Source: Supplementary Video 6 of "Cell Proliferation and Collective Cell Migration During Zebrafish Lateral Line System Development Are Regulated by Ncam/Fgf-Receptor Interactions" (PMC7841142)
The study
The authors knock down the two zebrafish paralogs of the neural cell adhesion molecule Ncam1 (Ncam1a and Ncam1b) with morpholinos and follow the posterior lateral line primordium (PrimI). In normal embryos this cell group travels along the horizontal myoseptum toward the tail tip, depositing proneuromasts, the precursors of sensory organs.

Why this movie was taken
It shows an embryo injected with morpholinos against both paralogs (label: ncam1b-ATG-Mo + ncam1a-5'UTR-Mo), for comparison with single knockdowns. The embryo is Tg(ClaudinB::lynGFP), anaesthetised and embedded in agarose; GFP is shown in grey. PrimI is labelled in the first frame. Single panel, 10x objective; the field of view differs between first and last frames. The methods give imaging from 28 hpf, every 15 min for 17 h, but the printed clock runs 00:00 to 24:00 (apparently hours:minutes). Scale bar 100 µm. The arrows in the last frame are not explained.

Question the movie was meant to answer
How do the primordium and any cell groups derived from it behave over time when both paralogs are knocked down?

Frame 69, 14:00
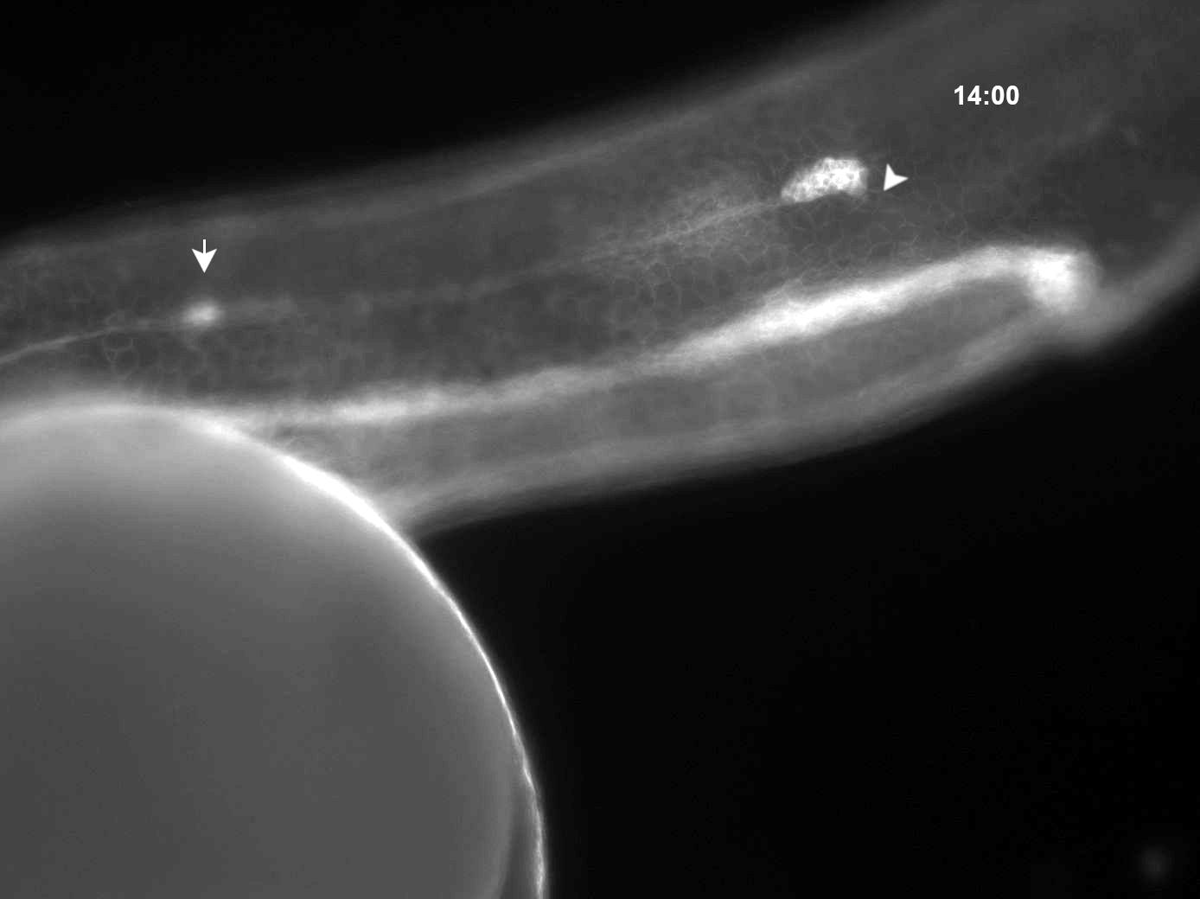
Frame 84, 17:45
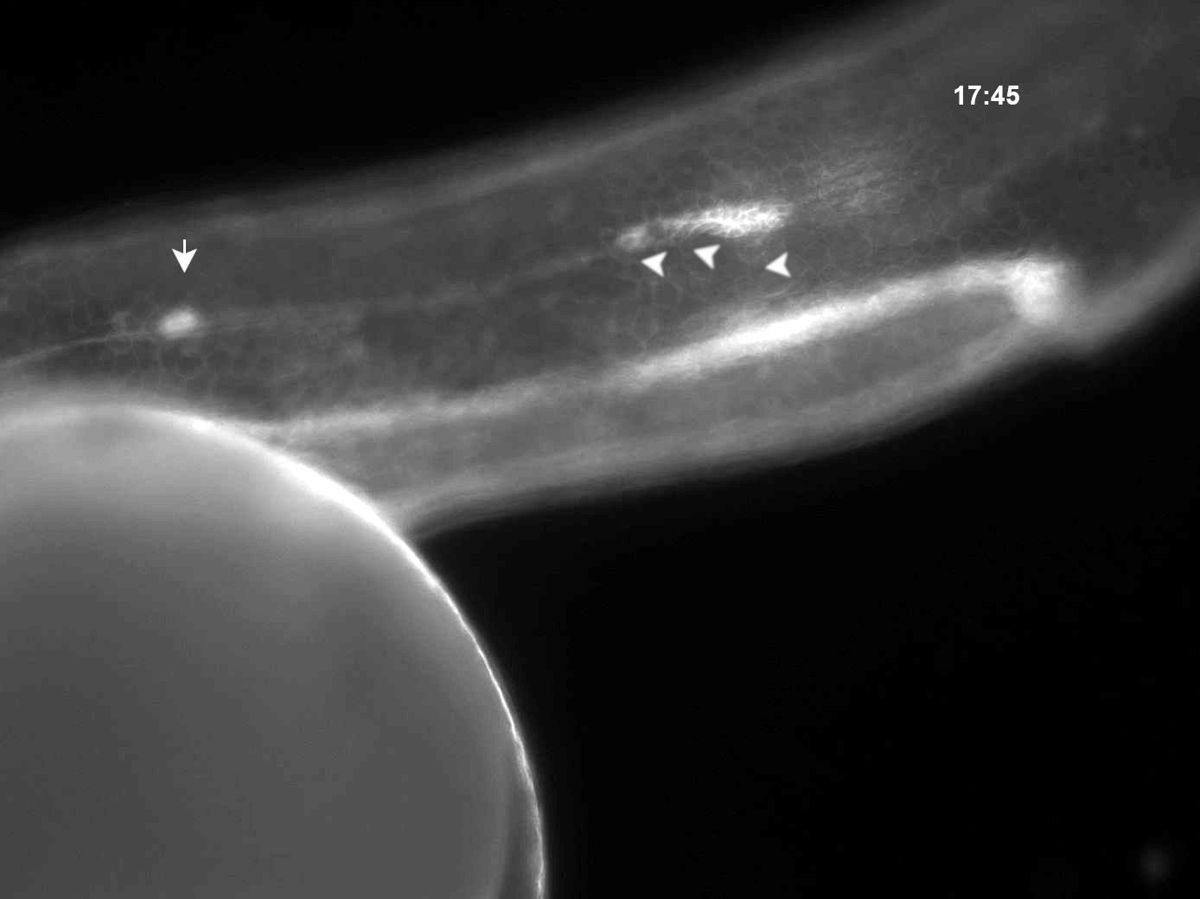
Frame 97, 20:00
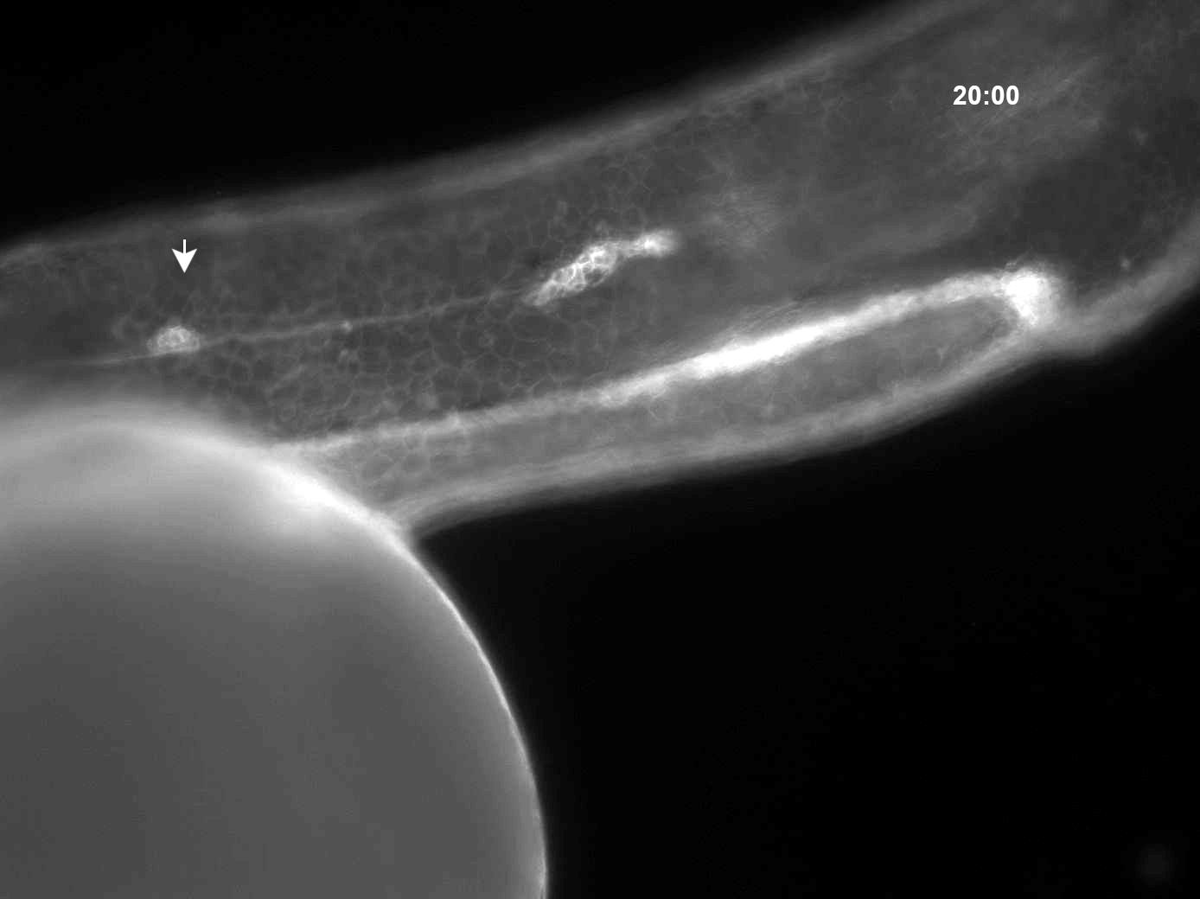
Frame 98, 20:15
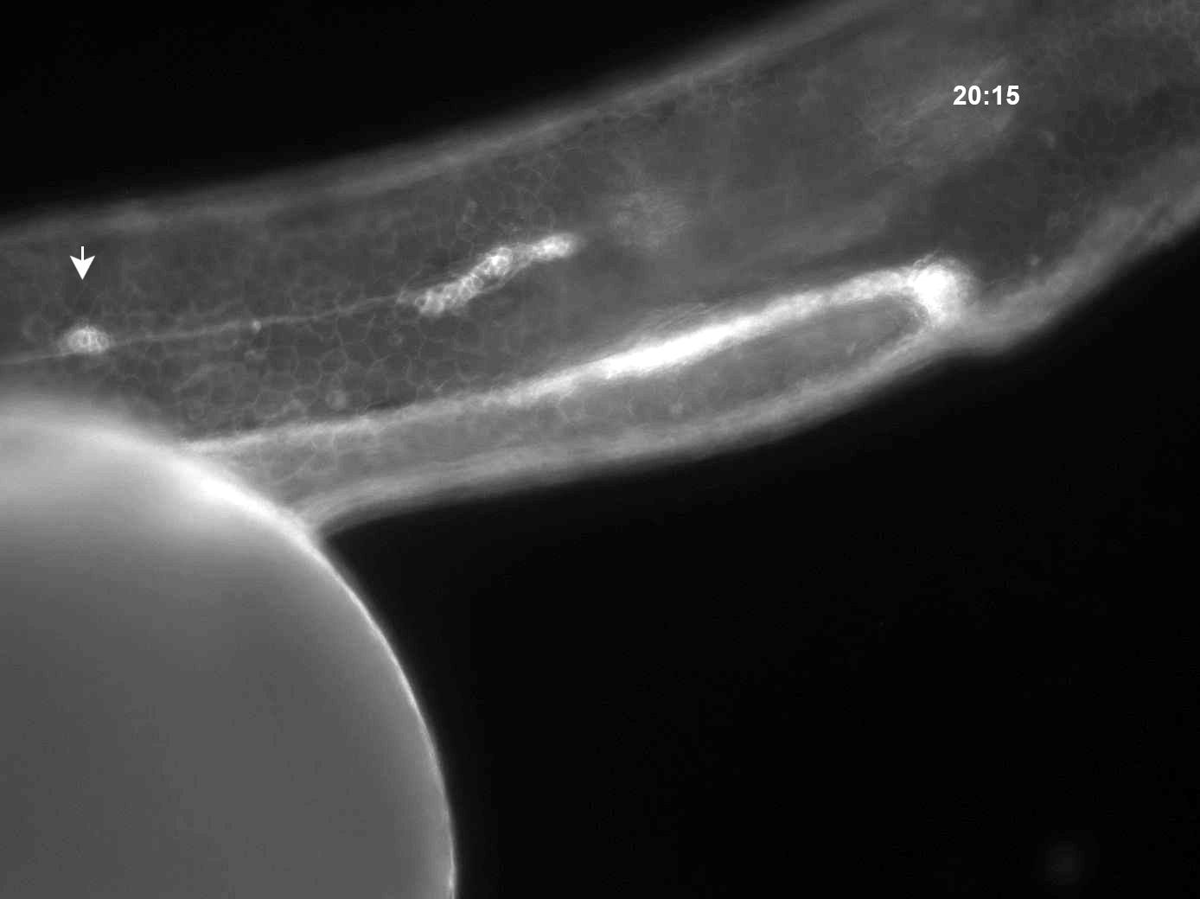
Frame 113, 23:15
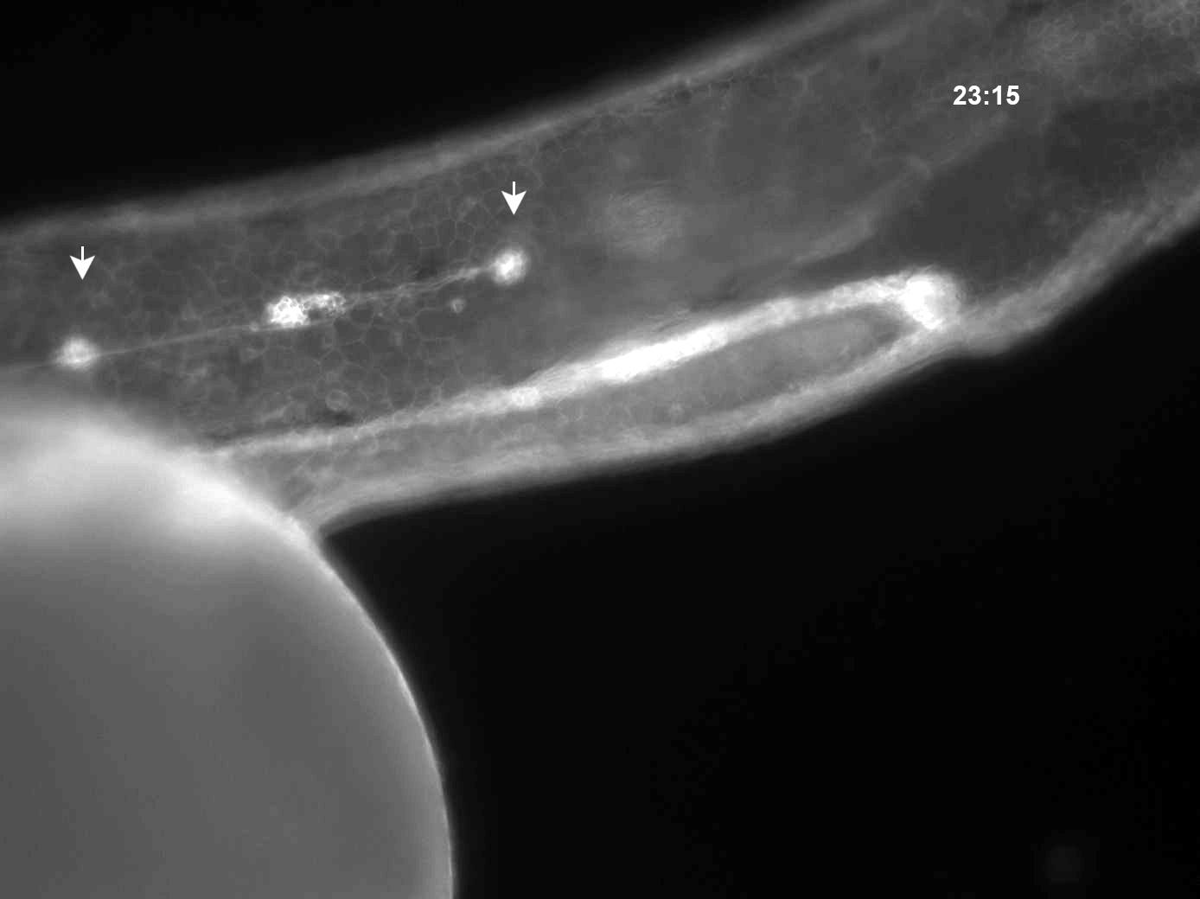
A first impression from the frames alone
PrimI rounds up and then migrates persistently headward for hours. Seen: after a ventral hook, PrimI becomes a ball by about 15:00-15:45. It re-extends on its headward side and keeps moving toward the head until about 21:00, with its bulk headward and a thin tailward end. The cloaca and first knot shift far less. Known: a primordium meeting an interrupted Cxcl12a trail can make a U-turn. Inference: motility and front-rear organisation survive double knockdown, but the choice of direction is lost. That is a different defect from simple slowing or loss of cohesion.

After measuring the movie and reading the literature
Primordium's headward U-turn is already reported
In the one available movie with both ncam1 genes knocked down, the migrating lateral line cell group really does round up, turn and travel back towards the head for hours, but the authors label it in the movie, describe it as a U-turn and offer a chemokine-receptor explanation.

The reversal is real, in one embryo. The primordium first travels tailward at about 51 µm/h (05:45-13:15). It then slows, bends ventrally and rounds up, its aspect ratio falling from 3.9 to 1.3 by 15:30. From there it moves towards the head. Relative to the cloaca, its centre shifts from -164 µm at 15:30 to -337 µm at 20:00, about 38 µm/h, in 18 of 18 headward steps. It stops at about 22:30. Both ends shift headward, so it is not merely stretching. The return lies on average 4.7 µm from the outbound path (maximum 13.8), while the cloaca moves 20 µm. Splices and annotation holds do not account for it. After 20:15 the track is approximate, with two tailward steps that probably reflect segmentation.

Among five companion movies, one reverses: an ncam1b single morphant that turns back by about 49 µm before its movie ends. Two other ncam1b morphants, the ncam1a morphant and the control do not. The hours-long return is seen only here, and no rate can be given.

The first reader's inference is only partly right. Motility survives. Direction is unstable rather than lost, because a long correct run comes first. Front-rear organisation is inferred from shape: at first a thin process leads headward with the bulk behind, and the bulk is headward only later. The defect is not shown to be separate from the small size, compression and tumbling that precede it.

The finding is not new. The authors label the headward migration in the movie, cite this video for backward migration, describe the U-turn in the S9 legend and attribute it to reduced cxcr7b. Cxcl12a is still scored as expressed in single morphants (Fig 6). Independently, eya1 mutants with little ackr3b, the same receptor, stall and sometimes U-turn headward, and a broken SDF1 trail can do this too.

A weakened self-generated gradient on a usable trail is the best explanation (about 60%), but it is untested in double morphants: no cxcr7b, cxcl12a or sensor is shown for them in the figures opened, and no mutant exists in the study. Partial improvement with p53 co-injection and reduced cxcr4b after ncam1a knockdown count against a clean reading. Figures 1, S1 and S2 quantify distance and neuromast number, not direction.

What is left is small: the cluster laid down during headward travel, labelled in the movie but not discussed in the text I read.

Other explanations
1. Local physical or chemokine break, or straying off the stripe and re-finding it headward (about 20%). For: the authors label 'leaving the horizontal myoseptum' at 08:45, PrimI stops at one spot, and interrupted trails cause U-turns. Against: cxcl12a scored as expressed in all ncam1b and ncam1a single morphants (Fig 6D), but that score cannot exclude a local gap and doubles were not shown.
2. Nonspecific morpholino effect or long-imaging stress (about 15%). For: curved trunk, no mutant, long imaging, and p53 co-injection moves the S1 means part-way to normal (neuromasts about 1.4 to 2.4, p=0.06; migration p=0.55). Against: control and mismatch morpholinos are normal, a second ncam1b morpholino gives the same truncation, ncam1b mRNA partly rescues (Fig 1E-G), and the control movie runs straight. None of these scored U-turns.
3. Reduced cxcr4b from the ncam1a morpholino (about 5%). For: Fig 6D. Against: the ncam1a movie shows no reversal (0 of 1), and a single ncam1b morphant reverses without it.
4. Drift, growth, splice, or stretching without migration: excluded by cloaca tracking and movement of both ends.

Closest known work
PMC7841142 (source, opened): the same embryo and event, reported and interpreted.
PMC11459259 (opened), nearest independent paper: eya1 mutants lose ackr3b, stall, average 14 µm/h and sometimes U-turn towards the head, with cxcl12a and cxcr4b retained. Same behaviour and proposed mechanism; different gene; its plotted mutant shows no neuromast deposition for the duration of the movie.
PMC1847803 (opened): says a primordium meeting an interrupted SDF1 trail makes a U-turn headward in about one tenth of cases (citing earlier work, not opened); there the trail, not the primordium, is altered.
PMC8631670 (search result only, not opened): delayed migration in cd9 mutants; not a test of reversal.
Left as new: only the cluster laid down during headward travel, which the movie labels.

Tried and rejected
Drift, growth, splices and repeated frames as the cause. Stretching without migration. First segmentation was contaminated by gut, text and arrows; the second caught only the bulk of PrimI and lost ends; numbers come from later whole-PrimI tracking. My earlier claim that outbound and return paths agree within 3-9 µm used hand-matched points; interpolation gives mean 4.7, maximum 13.8 µm. My earlier landmark drift of 15 µm counted x only; the full value is 20 µm. Reversal in Videos 2, 3, 4, 7: not found. Literature searches: checks.

